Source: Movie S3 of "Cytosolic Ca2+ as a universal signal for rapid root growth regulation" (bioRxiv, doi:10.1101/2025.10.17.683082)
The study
The authors use live imaging, microfluidics and optogenetics in Arabidopsis thaliana seedlings (Col-0 background, about 3-4 days old) to test how cytosolic calcium, extracellular pH and membrane potential relate to fast changes in root growth.

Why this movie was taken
It belongs to the experiments that change the calcium supply in the medium around living roots. Standard medium (AM+, 1.5 mM calcium) is replaced by calcium-free medium containing the calcium chelator BAPTA (0.1 mM in the movie legend; the main text mentions 1 mM), and calcium-containing medium is later returned. Single panel: grey transmitted-light image of roots and root hairs, with TRITC tracking dye overlaid in orange. The dye is mixed into the calcium-containing medium, so orange "grain" in the background marks that medium and its absence marks calcium-free medium; it does not report calcium inside cells. Exact genotype, frame interval, total duration and scale are not stated, and no clock or scale bar is evident in the two frames supplied.

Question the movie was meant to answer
What happens, if anything, to root growth and to the root hairs when external calcium is removed and then restored?

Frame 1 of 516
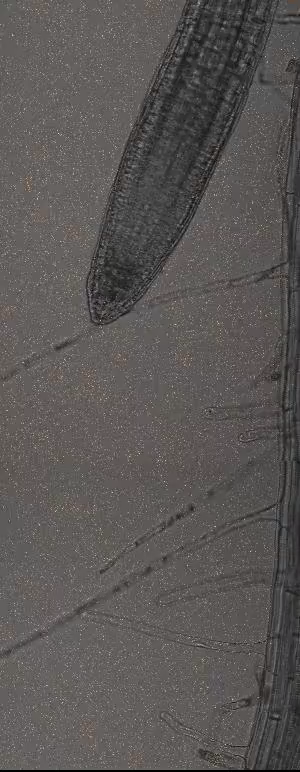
Two Arabidopsis roots with different modes of growth share the chamber. One presents its tip: a cap over the small, dense cells of the meristem, with cell files running shootward into the region where cells elongate. Those cells take up water under turgor while their walls yield lengthwise, and their combined lengthening drives the tip forward. The neighbouring root shows its mature, hair-bearing zone, where single epidermal cells have sent out tubes. Root hairs extend only at the apex, by secreting new membrane and wall there.

In other work, calcium entering the hair apex sustains a tip-high cytosolic gradient that helps focus secretion, while apoplastic calcium crosslinks pectin and stiffens the wall. Chelating external calcium with BAPTA could therefore starve calcium influx, loosen walls, or both, and the two growth modes need not respond alike.

For now the system is in its calcium-supplied baseline, since the tracking dye speckles the medium around both roots. The root tip has a smooth, intact outline, and the hairs range from short tubes with rounded, closed ends to long ones crossing the chamber; none has obviously burst. The short hairs are probably younger and may still be extending, but one frame cannot show whether either root or any hair is growing.

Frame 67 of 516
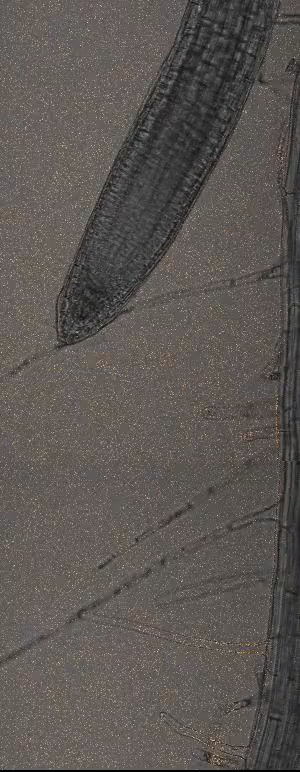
The root tip is elongating steadily in calcium-containing medium, since the tracking dye still surrounds both roots, so this stretch sets the growth rate to compare with calcium removal. The meristem and cap move forward as an intact unit in roughly equal steps, carried by cells lengthening behind them; division supplies cells but adds little length this quickly.

The tip also swings away from the neighbouring root as it advances, following the line of the hair that crosses its path. The hair may be deflecting it, although unequal elongation on the two flanks could produce the same bend.

The neighbour's hairs show no clear lengthening: the ends that can be followed stay nearly in place, which weakens my suggestion that the short ones are still growing. Dye collects along several of these hairs, especially near their bases, probably by sticking to their walls; it does not report calcium entry. No hair has visibly burst.

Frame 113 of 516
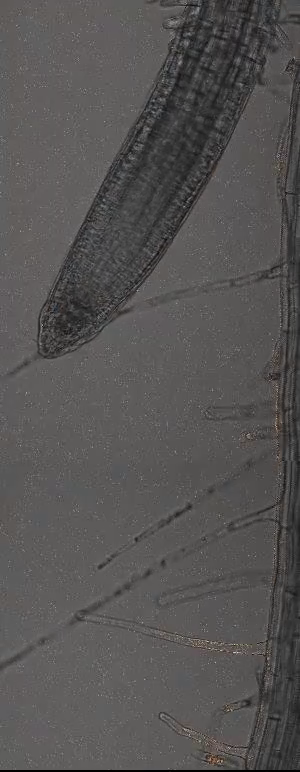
The root keeps elongating into the calcium switch and begins to speed up as the calcium medium leaves. Its tip advances slowly and evenly while the dye is dense, then takes clearly longer steps once the dye thins late in the interval. The cells nearest the tip are carried forward faster while tissue in the hair-forming region hardly moves, so the change lies in elongating cells rather than in the whole root sliding. Free calcium at the cell surfaces is probably falling, although exchange is incomplete and wall-bound calcium may persist. A lifted restraint on wall yielding is one explanation; the medium exchange itself is another.

Epidermal cells in this root's shootward part have started tip growth: rounded bulges on both flanks become short tubes while still in calcium medium. As actively growing hairs, they should be informative about calcium removal.

The neighbour's established hairs keep closed ends, with no visible bursting. Dye remains along some of them as the medium clears, which supports sticking to their surfaces.

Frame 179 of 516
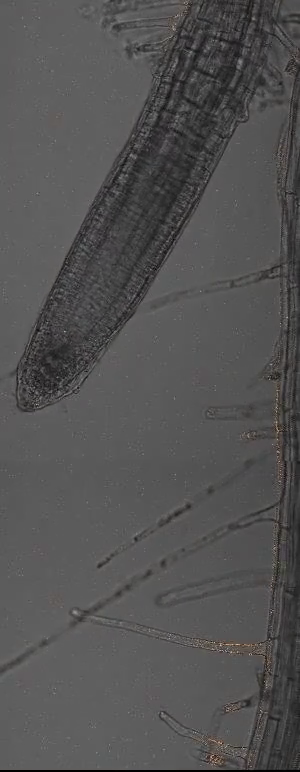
In calcium-poor medium the root elongates about twice as fast as at the end of the calcium baseline, while its young hairs fail. The dye falls to a few specks and the tip keeps its longer steps for most of the interval, easing only slightly around the time the hairs fail. External calcium therefore appears to restrain elongation here, by stiffening pectin or by sustaining a growth-limiting influx; neither is measured, and a response to flow is not excluded.

The young hairs first lengthen with sharp, rounded ends. Midway through the dye-poor period, several lose those ends within two or three frames and clouds of material appear at their tips, while the root beside them stays in focus. I read this as bursting: a calcium-poor apical wall yielding to turgor and releasing cytoplasm. In other work growing hairs also burst at the tip, where their wall is thin, when the medium is acidified (PMC9363702). New bulges then form on both flanks, closer to the root tip, so hair initiation continues.

One pale hair on the neighbour edges slowly past the dark hair it crosses and stays closed; the other established hairs do not change. Small flaps at the cap's flank may be detaching cap cells.

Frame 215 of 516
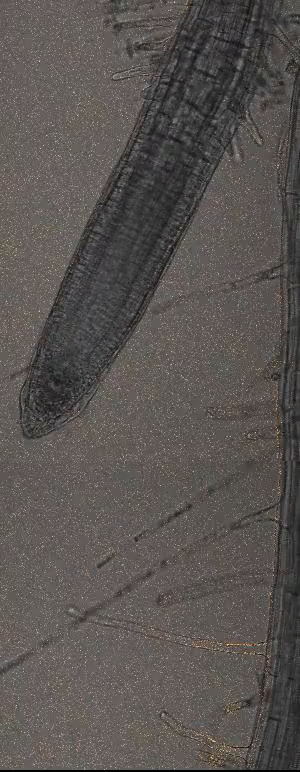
Calcium-containing medium returns, and the root first slows sharply, then accelerates. Its tip drops to less than half its previous rate just as the dye begins to reappear, not while the medium is calcium-poor. It then recovers as the dye thickens and exceeds its earlier speed by the end. A transient calcium influx with rapid wall alkalinization could give such a brief brake; in other work the calcium channel CNGC14 is needed for prompt auxin-induced surface alkalinization and growth inhibition (PMC10414970). Nothing here reports calcium or pH, and the later acceleration shows that resupply does not simply hold growth down.

The bulge I noted on the flank does become a hair. It is joined by a second, and both lengthen into clear, round-ended tubes, mostly after the dye returns. A sharp new hair also extends among the failed ones, from the bulge that formed in calcium-poor medium. These epidermal cells therefore kept their polarity.

The older hazy hairs stay dark and ragged without obvious regrowth, which favours bursting over focus drift. The neighbour's pale hair continues to extend slowly; its other hairs keep their length.

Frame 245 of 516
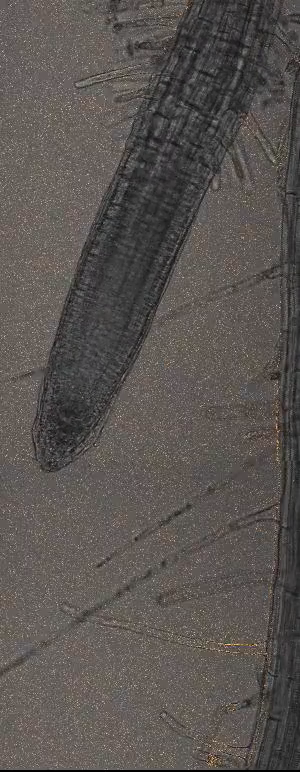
With calcium restored, the growing root elongates at its fastest and its epidermis resumes tip growth in earnest. The sharp young hair among the damaged ones lengthens by well over half, and the hairs on the opposite flank lengthen with smooth, closed ends while another emerges closer to the tip. New apical wall is therefore being added fast enough to extend each tube yet firm enough to contain turgor. The older ragged hairs remain stunted beside them, which further supports lasting damage to those cells rather than a general loss of hair growth.

The root tip advances most in the first steps, then settles only slightly lower, still at least twice its calcium-medium baseline. The acceleration after resupply is therefore largely sustained, so plentiful external calcium does not by itself keep this root slow.

The tip also swings back toward the neighbour after passing the crossing hair. Its outer flank must be elongating faster, possibly gravitropically or because the obstacle has been cleared. Loosened cap layers stay attached. The neighbour's pale hair slowly adds length beyond the crossing point, behind a bright apex that probably marks dense cytoplasm; its other hairs do not visibly lengthen.

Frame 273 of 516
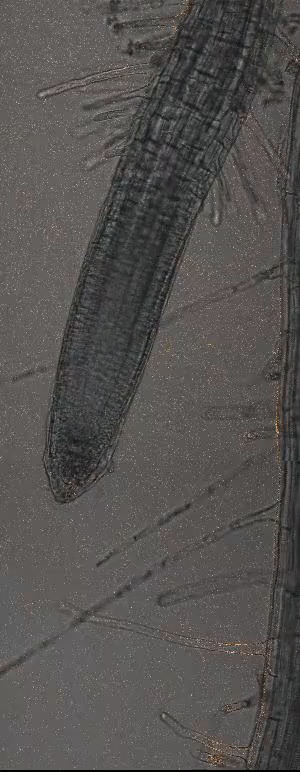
The root is entering what appears to be a second calcium withdrawal with elongation and tip growth both active. Dye remains dense for the first half, then thins to scattered specks, so calcium-free medium is probably replacing the calcium supply again. The tip advances in nearly equal, long steps throughout, with neither a pause nor a jump as the dye thins, and it keeps swinging toward the neighbour, so the unequal flank elongation persists.

The young hairs on both flanks lengthen markedly, and more emerge closer to the tip as epidermal cells there begin tip growth. The longest keeps a clear, rounded end, and I see no definite new bursting. These hairs now offer a repeat test of whether growing apices fail when calcium falls; the earlier damaged hairs remain stunted.

The outer cap layers flare further from both flanks. This progresses while dye is still plentiful, favouring ordinary cap-cell shedding over an immediate effect of calcium loss, though the earlier withdrawal could have loosened them. The neighbour's pale hair is still extending slowly, and its other hairs keep their length.

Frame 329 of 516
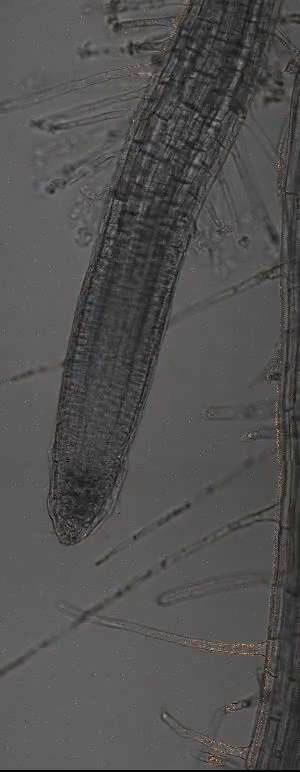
Growing root hairs fail again in calcium-poor medium, while the root keeps elongating but slows from its peak. As the dye thins to rare specks, hairs on both flanks go on lengthening with closed, rounded ends. Then, within about two frames midway through the interval, nearly all lose those ends and clouds of material appear around them; they stop extending and turn dark and ragged. The longest hair turns faint in the same moment, so it probably fails too. This repeat strengthens my bursting interpretation. The near-synchronous failure after a lag suggests that calcium must fall below what a growing apex needs, through weaker pectin crosslinking, disrupted calcium-guided secretion, or both.

The root tip's steps shorten gradually by about a third, with no abrupt drop when the hairs fail. The first withdrawal was followed by faster elongation, so calcium removal does not change root growth in one fixed direction. Its elongating cells lie tipward of the damaged hairs and spread growth along their walls, which may explain their tolerance.

The neighbour's slowly growing pale hair stops extending early in this withdrawal without rupturing, perhaps because calcium ran short or because it had matured. Its other hairs remain intact.

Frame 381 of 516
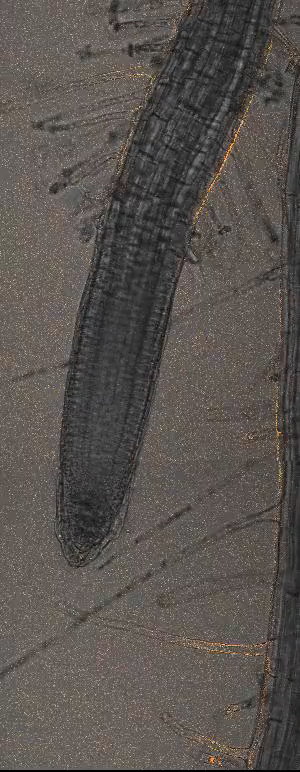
Calcium return promptly brakes the root, as it did at the first resupply, but this time elongation stays low. The tip holds its rate while the medium is still dye-free, then drops to about half just as dye abruptly refills the chamber, and recovers only slightly. The drop is confined to the elongating region, because the hair-bearing part stays in place. Restored calcium could stiffen walls or trigger an inhibitory influx; the exchange itself could also contribute. The tip swings further toward the neighbour, so the two flanks still elongate unequally.

The burst hairs remain dark and ragged without clear regrowth. Some of the diffuse material around them disappears as fresh medium arrives, probably washed away, which fits released cytoplasm, although clumps remain on the flank away from the neighbour. Short new hairs emerge among the remnants on both flanks late in the interval, so epidermal cells can again start tip growth.

Dye builds up along the hair-bearing flank facing the neighbour, and more weakly at the cap's apex, probably by sticking to walls or damaged hair bases; it does not show calcium uptake. The neighbour's hairs keep their length, including the pale one, which does not resume growth.

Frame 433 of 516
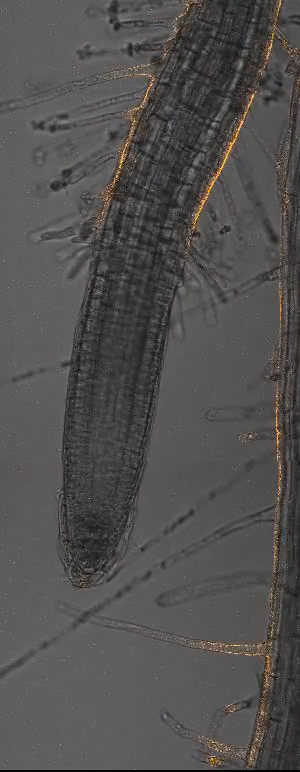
Calcium resupply lets the root rebuild its growing hair population. While dye is dense, the short hairs lengthen into clear tubes on both flanks, and further bulges form closer to the tip. Tip growth therefore resumes mainly through newly initiating cells. On the flank away from the neighbour, one tube extends from beside or out of a dark, swollen remnant; I cannot tell whether a failed hair has resumed growth there or a new one is growing past it. The other ragged hairs do not recover.

The dye then clears abruptly to rare specks, starting a third calcium withdrawal. The new hairs keep rounded, closed ends so far, fitting the delay before earlier failures.

The root tip advances slowly and evenly while calcium medium is present, then speeds up by roughly half as the dye clears. This repeats the response to the first withdrawal and again suggests that external calcium restrains elongation, although medium exchange may contribute. Dye spreads along both hair-bearing flanks and gathers at the cap's apex, and persists after clearing, supporting surface sticking. The neighbour's hairs keep their length.

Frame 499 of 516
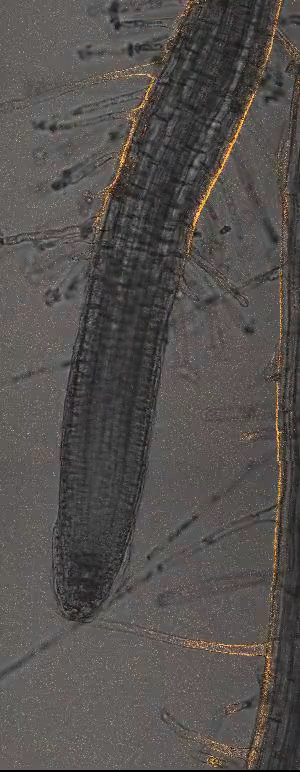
The third calcium withdrawal repeats the split between tip growth and root elongation. While the medium stays nearly dye-free, new hairs on both flanks first lengthen with rounded ends. Past mid-interval, hairs on the flank away from the neighbour lose their ends almost together. Within a couple of frames two facing the neighbour follow, and another there, still closed, loses its contents several frames later. Hairs that started growing after the second resupply thus fail after a similar lag, so the vulnerability belongs to the growing apex rather than to one group of cells. Bursting remains my reading, and its spread shows that hairs do not share one exact breaking point. One hair facing the neighbour keeps a clear, closed end but stops lengthening, suggesting that calcium loss can arrest tip growth without rupture.

The root tip holds its raised rate, well above that in calcium medium, until about when the hairs fail, then slows modestly. By then it is meeting the neighbour's pale hair, so contact may contribute. Dye returns only at the end, and the tip's steps begin to shrink with it. The damaged hairs show no regrowth, and the neighbour's established hairs keep their length.

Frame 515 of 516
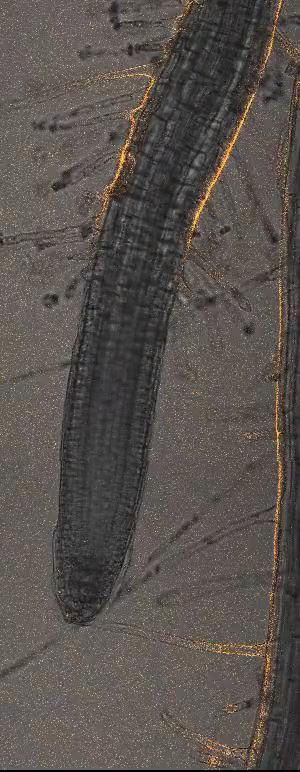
The root falls to its slowest elongation in the movie as calcium-containing medium returns for the third time. Its tip creeps forward at less than half its rate just before, with no visible burst of elongation. Each of the three resupplies has thus begun with a prompt slowing. Only the first was followed by acceleration, and this stretch is too short to exclude a later recovery. The tip now lies against the neighbour's pale hair, so mechanical contact may add to the slowing.

The failed hairs stay short. On the flank away from the neighbour, their hazy, swollen ends now look like compact dark remnants, probably because fresh medium clears loose cytoplasm or the remaining contents condense. The hair that stopped without rupturing still shows a closed end but does not resume lengthening, and dye gathers along it, so its arrest could be lasting or merely slow to reverse. No new hair clearly emerges.

The neighbour's established hairs keep their length. Across the three withdrawals, growing hair apices fail repeatedly while the root keeps elongating. Whether lost calcium influx, weakened wall pectin or both cause this remains unresolved here.

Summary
Root elongation and root-hair tip growth both run on turgor against a yielding wall. Elongating cells spread that yielding along their length, whereas a hair concentrates it at an apex of newly secreted wall. Times are frame numbers, since the movie shows no clock.

The root elongates slowly in calcium medium (1 to about 100), then about twice as fast in the first withdrawal; its young hairs burst at 160–161. As calcium returns (from about 182) elongation dips to less than half, then climbs to its fastest (209–270) while new hairs grow. In the second withdrawal (from about 265) elongation declines gradually and nearly all growing hairs fail at 308–309. Calcium returns abruptly at 341; elongation halves and stays low, and new hairs appear by 381. In the third withdrawal (from about 416) elongation rises by more than half, hairs fail at 472–485, and growth slows modestly. The third return (from about 496) brings the slowest elongation. On the neighbour, one pale hair lengthens slowly until about 290 and never visibly bursts; the others do not change.

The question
Removing external calcium repeatedly makes growing hairs fail, probably by bursting, roughly 40–60 frames after the dye is half gone. Restoring it does not clearly rescue failed hairs, but new hairs grow after the first two resupplies; the third is too short to judge.

The root keeps elongating throughout. It speeds up after the first and third withdrawals but not the second, which began at its fastest rate. It slows promptly at all three returns, although the first slowing is brief and followed by acceleration. External calcium therefore seems to restrain elongation, on top of slower changes in growth rate.

The movie answers clearly for hair failure and partly for root growth. It shows one root, without a medium-exchange control or calcium reporter, and the tip meets a neighbouring hair late on. It cannot separate lost influx from wall weakening or other BAPTA effects.

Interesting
1. Most fast-growing hairs rupture within a few frames of each other, yet one hair facing the neighbour stops without rupture (472–515), and the neighbour's slow pale hair survives the first withdrawal and stops intact in the second. Rupture may depend on growth rate as well as calcium. I am confident of the timing, less of the cause. Test: step calcium through buffered levels with a cytosolic calcium reporter and a membrane-integrity dye, varying osmolarity.

2. Each calcium return coincides with an immediate drop in elongation (181–193, 341–365, 497–513). A calcium influx with wall alkalinization could act this fast; CNGC14-dependent alkalinization accompanies rapid auxin growth inhibition (PMC10414970). The drop is clear, the mechanism a guess. Test: repeat with calcium and pH reporters, in cngc14 mutants, and with dye-only exchanges.

3. Tracking dye builds up along the hair-bearing flanks and, more weakly, at the cap's apex (365–515), but not along the flanks of the young tip. Surface binding is likely; exposed pectin, cap mucilage or leaked hair contents could cause it. Test: cycle dye without BAPTA, use hairless mutants, and label pectin.

